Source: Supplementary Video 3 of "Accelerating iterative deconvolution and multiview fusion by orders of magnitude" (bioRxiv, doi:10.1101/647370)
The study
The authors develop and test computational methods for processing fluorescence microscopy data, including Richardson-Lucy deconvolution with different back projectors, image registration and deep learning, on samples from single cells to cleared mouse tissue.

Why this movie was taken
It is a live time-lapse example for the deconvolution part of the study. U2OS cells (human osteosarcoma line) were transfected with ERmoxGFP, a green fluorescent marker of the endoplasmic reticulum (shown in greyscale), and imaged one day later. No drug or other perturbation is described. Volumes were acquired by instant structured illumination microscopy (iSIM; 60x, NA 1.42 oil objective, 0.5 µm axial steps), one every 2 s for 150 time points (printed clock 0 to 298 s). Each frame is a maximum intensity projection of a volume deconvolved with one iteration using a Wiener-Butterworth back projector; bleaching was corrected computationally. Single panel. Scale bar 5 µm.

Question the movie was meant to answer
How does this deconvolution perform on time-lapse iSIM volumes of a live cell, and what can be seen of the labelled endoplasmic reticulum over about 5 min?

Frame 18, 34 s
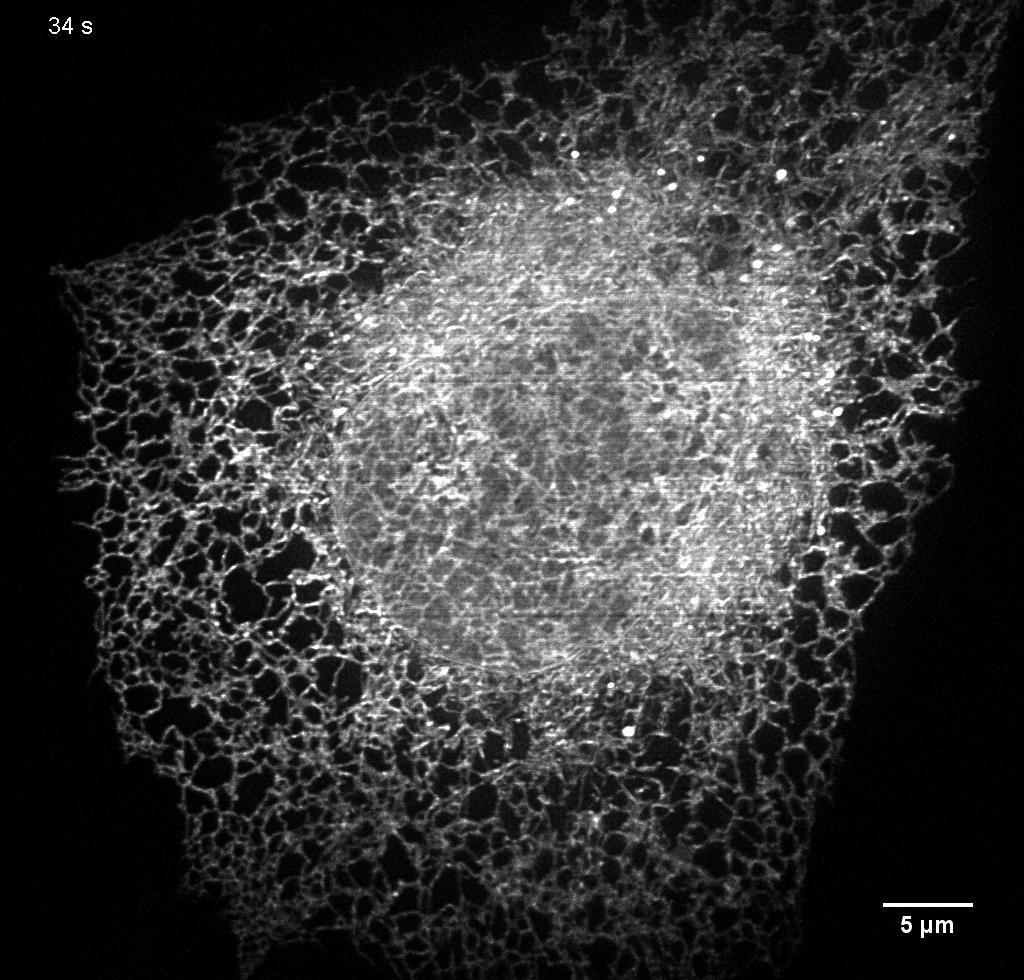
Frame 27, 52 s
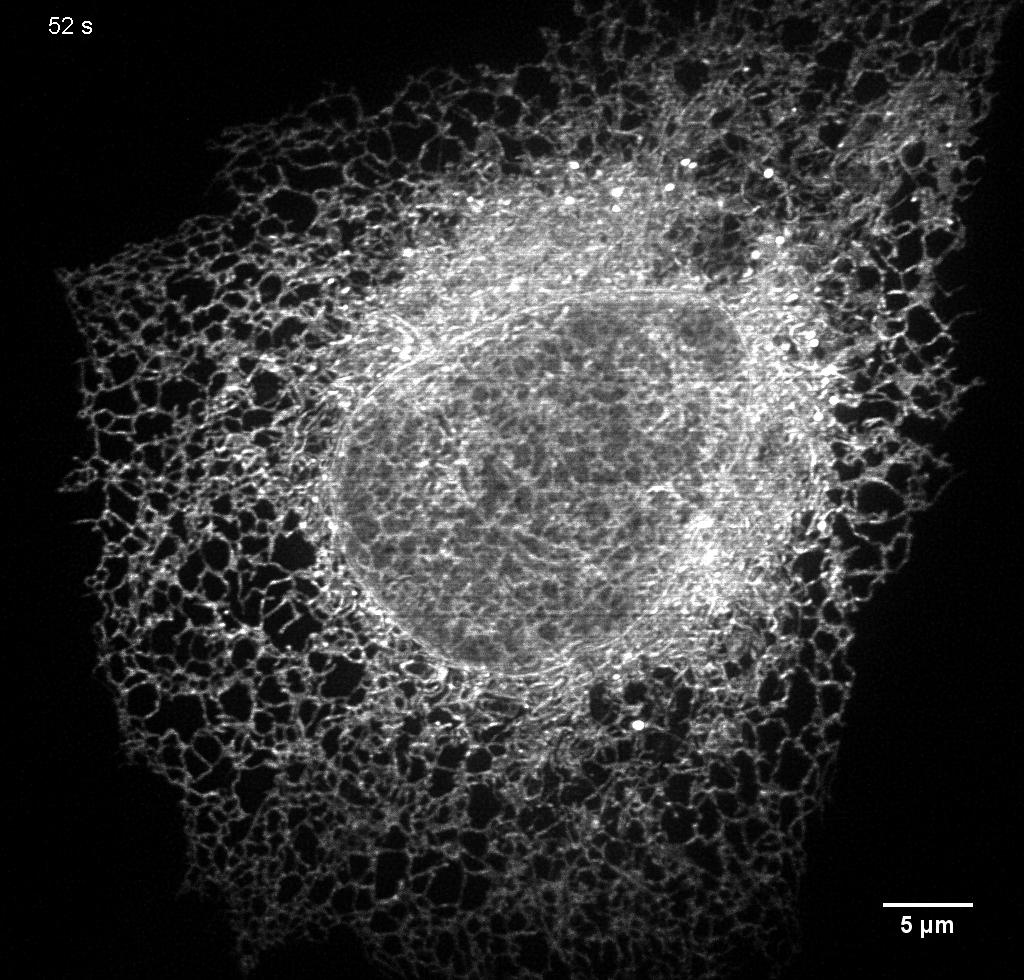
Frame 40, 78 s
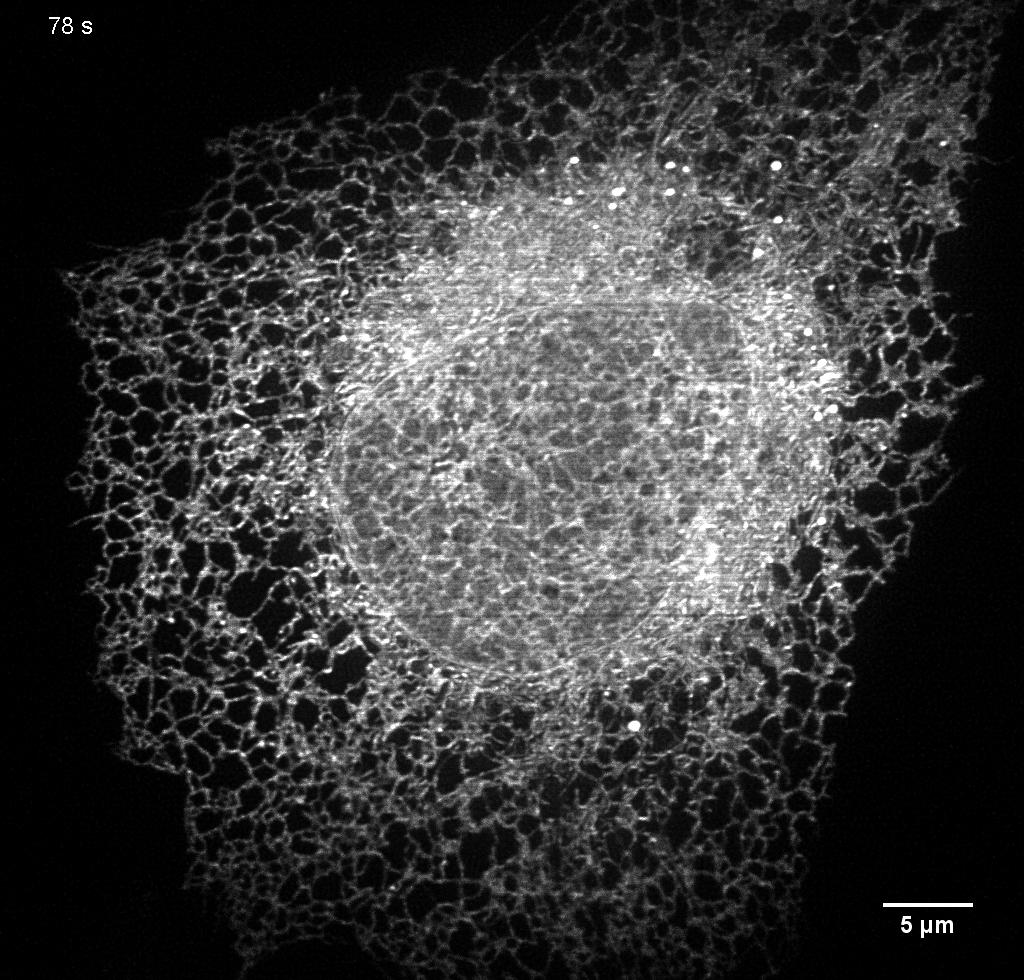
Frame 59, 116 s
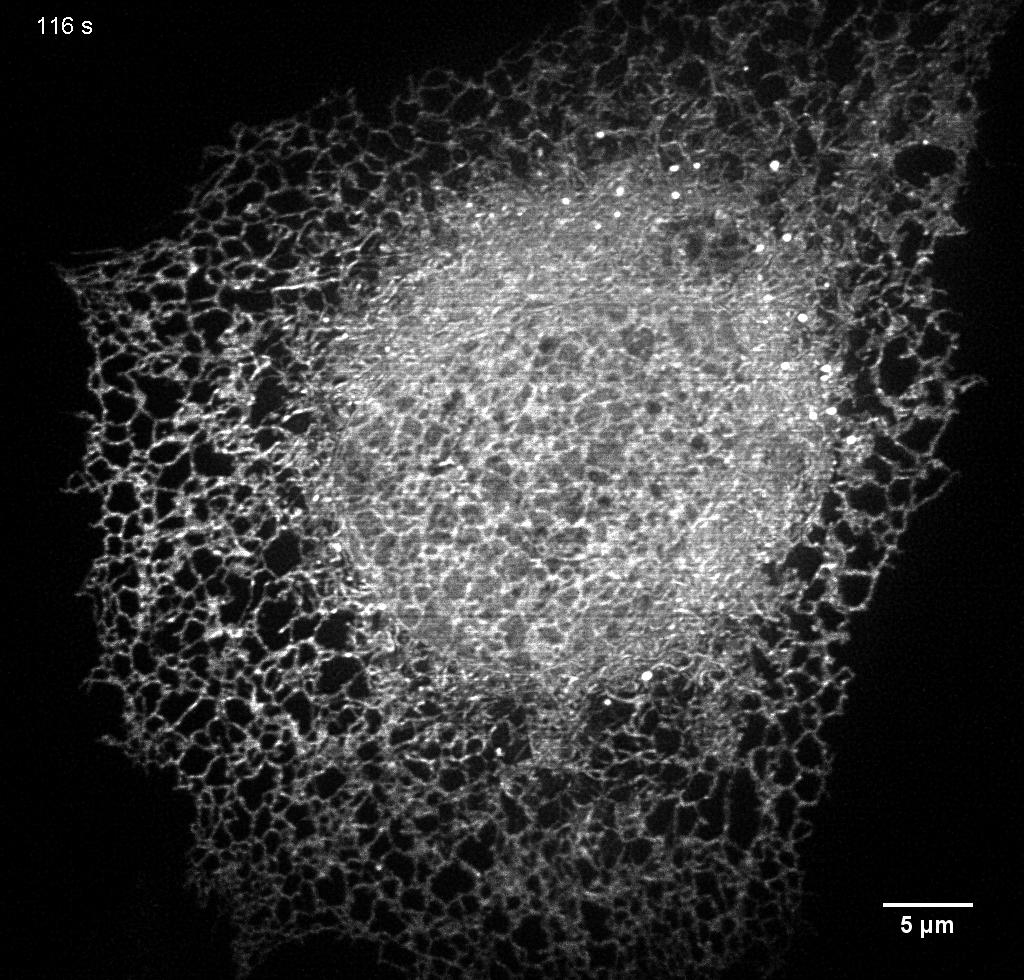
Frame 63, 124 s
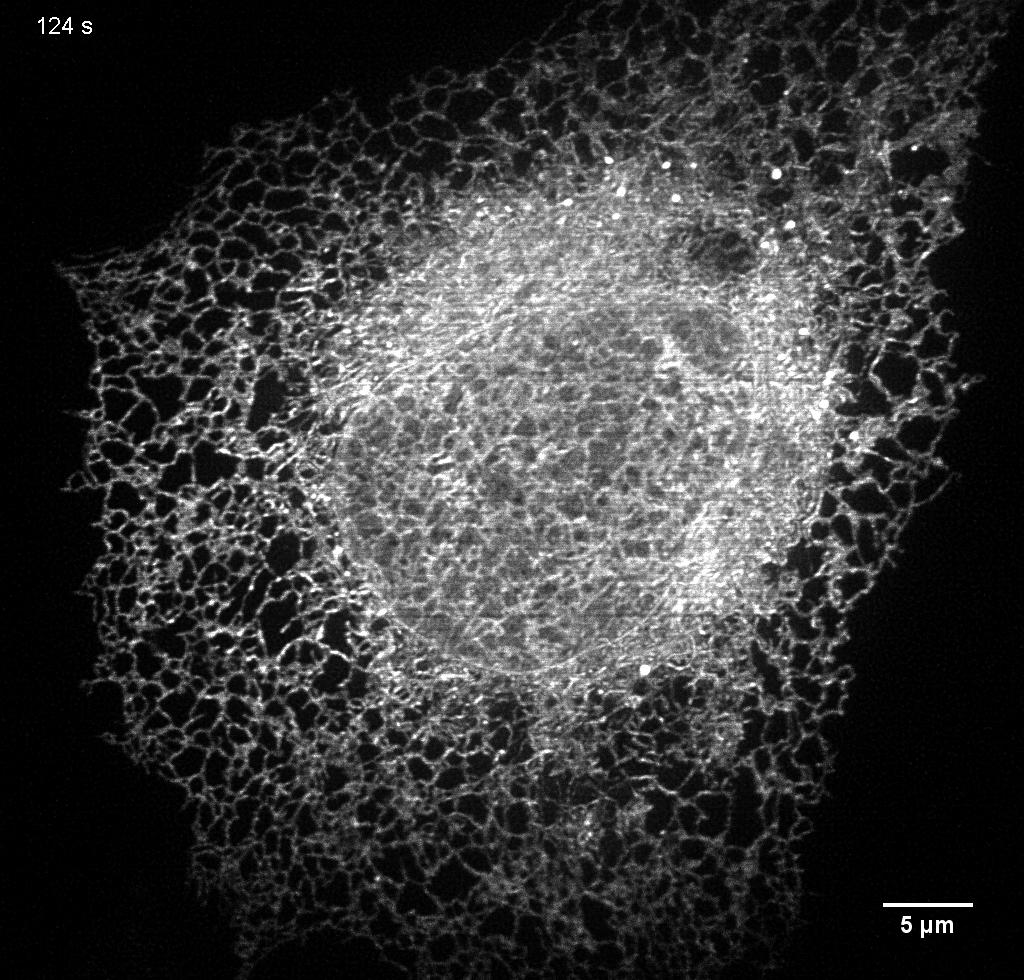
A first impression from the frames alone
Blind-ended ER tubule keeps its tip fixed for about 150 s, then joins the network at that spot. Frames: a tubule about 1 µm long ends inside an open polygon from 22 s to about 172 s. Its tip stays within a few tenths of a micrometre while the polygons around it merge, split and slide. By 174 s another tubule meets it at that spot. Established: an unfused tubule under membrane tension usually retracts or fuses within seconds. Inference: the tip is anchored to an unlabelled partner (stable microtubule, plasma-membrane contact, adhesion or organelle), and the anchor may set where a junction later forms. A tubule that continues below the imaged depth or is too dim to detect would look the same.

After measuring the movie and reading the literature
Dead-end ER tubule stays put for minutes
In one living human cell, one endoplasmic reticulum tubule keeps its end at the same spot in 69 of 76 frames over 150 s, and its last micrometre pointing the same way, while the network around it rearranges; what holds it is not visible.

Not tested first: only the ER is labelled and only projections exist, so nothing here shows what holds the tubule, and fusion cannot be told from crossing. One cell was seen.

The endoplasmic reticulum is a web under tension. Growing tubules fuse or pull back; in COS7 cells growing tips give up at about 0.25 per second, and free ends are described as rare and unstable. A free end that stays is worth checking.

It is there. Left of the nucleus a tubule ends inside an open polygon, and its end is found within a quarter of a micrometre of one spot in 69 of 76 frames, 22 to 172 s. The image does not drift, and little signal continues past the end. The spot ties for the most persistent end point in the periphery in one census; in a stricter one, which breaks real tracks, other sites equal or exceed it.

Its last 0.9 µm is steady as well: its direction keeps within 15 degrees in 97% of the 76 frames, while the tubule further back moves freely. This fits a hold along the shaft, such as a stable microtubule. But scatter grows with distance from the tip, which also fits one strong contact at the end. At three other candidate sites the shaft swings by 26-28 degrees at two and is steady for part of the time at the third. Shaft fixation is thus a feature of this tubule, not of long-held ends in general.

The blind state is two bouts, 52 and 76 s, with a loop or branch touching the tip between them. The tubule joins its neighbours at 174 s, shows as a stub again at 186-196 s, and then becomes a bend.

The first reader's idea that the anchor sets a later junction failed its test. ER covers the spot in all 47 later frames, but so it does at 12.7% of random positions, and junctions near it are fewer (30% of frames) than at typical ER points (66%).

The source paper uses the movie for processing speed; its legends and table show no other live ER data. The nearest work is the liquid-network study, in which ER nodes are pinned to static structures. Left as new is one measured blind end, parked for about 150 s with its last micrometre fixed in direction: a new case of a known kind. A microtubule channel and single z-planes would separate a track, a point contact and a steep vertical bend.

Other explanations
(1) Point contact at the tip (plasma membrane, adhesion, endosome or lysosome, mitochondrion), about 33%. For: bright tip in 91% of clean frames, scatter rising with distance from the tip, swinging shafts at two other sites. Against: a shaft pivoting on one pin should turn more than 5 degrees when its base moves. (2) Continuation out of the imaged volume (6 slices x 0.5 µm) or below detection, about 12%. Against: no shift with a nuclear focus proxy (rho 0.02, p 0.86, n=70, frames preselected to a narrow tip range, so weak), same tip in refocused f59, 83, 84, dark beyond the tip at high gain. A steep bend survives these. (3) Labelled inclusion, about 3%. (4) Camera, registration or deconvolution artefact, about 2%: surrounding ER moves and signal leaves by f136. Several tips in turn: possible before f12 and in f38-49; in f50-87 no swap seen at 2 s sampling.

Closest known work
Nearest: PMC11494354 (opened), COS7 ER as a liquid network. Same: ER pinned to static structures, minute-long persistent points (cited from plants), kinks read as pins, growing tips fuse or retract. Differs: pins are network nodes; passages read show no long-lived blind end. PMC5021524 (opened): free ends are rarely seen and proposed unstable, ends being in junctions or on motors or microtubule tips; this tubule is a visible, apparently anchored free end, consistent with their view. PMC4033215 (opened): persistent tubules and puncta in tobacco, possible anchors; not blind ends. PMC8355327 (opened): static ER-microtubule links. PMC7090928 (opened): membrane tubes slide on microtubules and stop at their ends in vitro. PMC5705721, PMC8732269 (opened): no match in passages read. Left as new: one measured mammalian blind end held for about 150 s with its last micrometre fixed in direction.

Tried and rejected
Rejected: drift. Focus shift and dim continuation are disfavoured, not excluded. Withdrawn after test: that the spot is specially re-used by ER and becomes a junction site (at chance or below). Withdrawn: that shaft fixation is general (1 of 4, or 2 of 4 for part of the time). Weakened: shaft scatter of 0.04-0.08 µm came from 70 selected frames and a +-4 px window; without selection it is 0.11-0.21 µm. Census limits: unfiltered end points are mostly mesh fragments (about 1,800 per frame); the stricter filter gives median fixed dwell 2 s and 37 of 11,660 runs over 60 s at one setting, but breaks real tracks (target 80-126 s), so it ranks sites and does not give lifetimes. By rank in a check other sites equal or exceed the target. (133,434) and (906,234) are junctions or mesh edges.

